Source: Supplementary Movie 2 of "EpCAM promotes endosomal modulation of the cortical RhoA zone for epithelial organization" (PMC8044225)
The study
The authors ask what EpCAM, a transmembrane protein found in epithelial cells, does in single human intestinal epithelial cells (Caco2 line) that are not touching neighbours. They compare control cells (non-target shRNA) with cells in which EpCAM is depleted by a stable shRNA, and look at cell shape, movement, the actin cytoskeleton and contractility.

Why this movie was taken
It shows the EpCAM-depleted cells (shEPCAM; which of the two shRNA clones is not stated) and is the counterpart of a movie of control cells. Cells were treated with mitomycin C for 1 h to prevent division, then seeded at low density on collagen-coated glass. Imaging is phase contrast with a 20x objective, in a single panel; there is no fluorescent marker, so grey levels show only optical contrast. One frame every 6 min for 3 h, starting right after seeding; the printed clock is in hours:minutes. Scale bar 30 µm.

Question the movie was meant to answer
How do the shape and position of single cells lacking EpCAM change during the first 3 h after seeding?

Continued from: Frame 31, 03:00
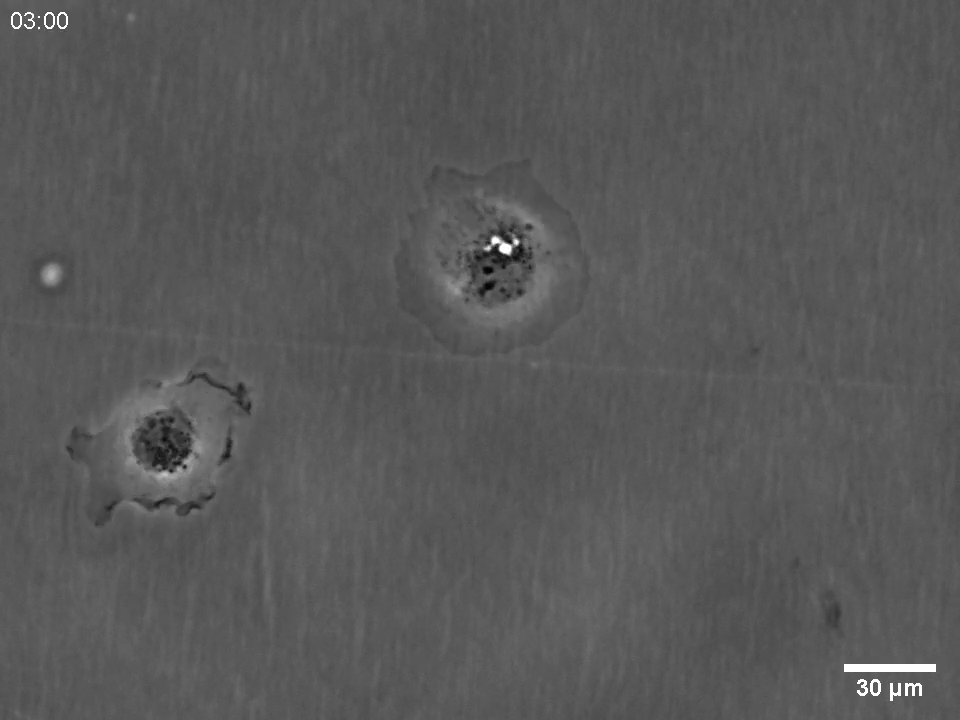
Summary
An isolated Caco2 cell spreads when actin-driven protrusion, secured by integrin adhesions on collagen, overcomes the cortical tension that rounds it; these molecules are inferred, not seen. The first EpCAM-depleted cell began round with one knobby, probably blebbing, flank. By 00:24 the knobs had become blunt lobes, and from 00:24 to 00:36 it fanned a thin sheet all round, its span rising from about 36 to 54 µm. Spreading then slowed sharply: the cell covered about 2,100 µm² at 00:36, 2,600 at 01:24 and 3,000 at 03:00, as the body flattened and local gains at the rim barely exceeded losses. From about 02:12 to 03:00 its outline shifted about 11 µm, down and to the right, possibly early crawling. The second cell appeared at the field's edge by 00:12, drifted passively, and came to rest between 00:24 and 00:30. It put out ruffles and changing corners for about two hours, reaching about 60 by 55 µm only by 03:00. The cells never touched.

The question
Both cells go from round to spread, but by different routes: one through an even fan that stays nearly round, the other through angular, ruffling lobes (00:24, 01:00, 02:12, 03:00). Neither settles on one lasting front. The first cell's outline stays in place until about 02:12, then moves at about 0.2 µm/min; its nucleus creeps at about 0.1 µm/min from 01:00 onward. The second, once attached, shifts only about 8 µm; its earlier, faster movement was probably rolling or drift. In the control movie two cells are already spread at time zero, hold elongated or crescent shapes with ruffling fronts, and the one followed moves at about 1.3 µm/min, turning back after about 110 µm. Those cells also meet neighbours, so the match is imperfect. The contrast fits delayed polarity after EpCAM loss, but a companion EpCAM-depleted cell (Supplementary Movie 3) does break symmetry into a crescent. Few cells that behave differently cannot define a typical response; many tracked cells are needed.

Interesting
First, the cells spread out of step. The first fans out within 36 minutes, whereas the second needs over two hours after it stops drifting. Ordinary Vero cells also divide between even fans and separate lamellae with concave edges (PMC6310885), so the two routes need not reflect EpCAM. Differences in adhesion, cortical tension, residual EpCAM or recovery from detachment could contribute; imaging many cells with integrin, myosin and EpCAM readouts could test it.

Second, the second cell's dark, curved folds keep relocating before a pale sheet extends past one of them from 02:42. Poorly anchored ruffles may delay spreading. I am moderately confident they are ruffles; imaging LifeAct and paxillin in TIRF, with Arp2/3 inhibition, would test this.

Third, the first cell's bright vesicles or droplets resolve from a cluster into a few large ones, the biggest about 5 µm wide by 01:36 to 01:48, then shrink, leaving a few small ones at 03:00; the second shows no comparable cluster. The nucleoli stay sharp throughout, so a gross focus change is unlikely. They could be vacuoles or lipid droplets that fuse and then lose volume, or flatten with the cell. Lipid and endosome dyes with z-stacks would distinguish these.

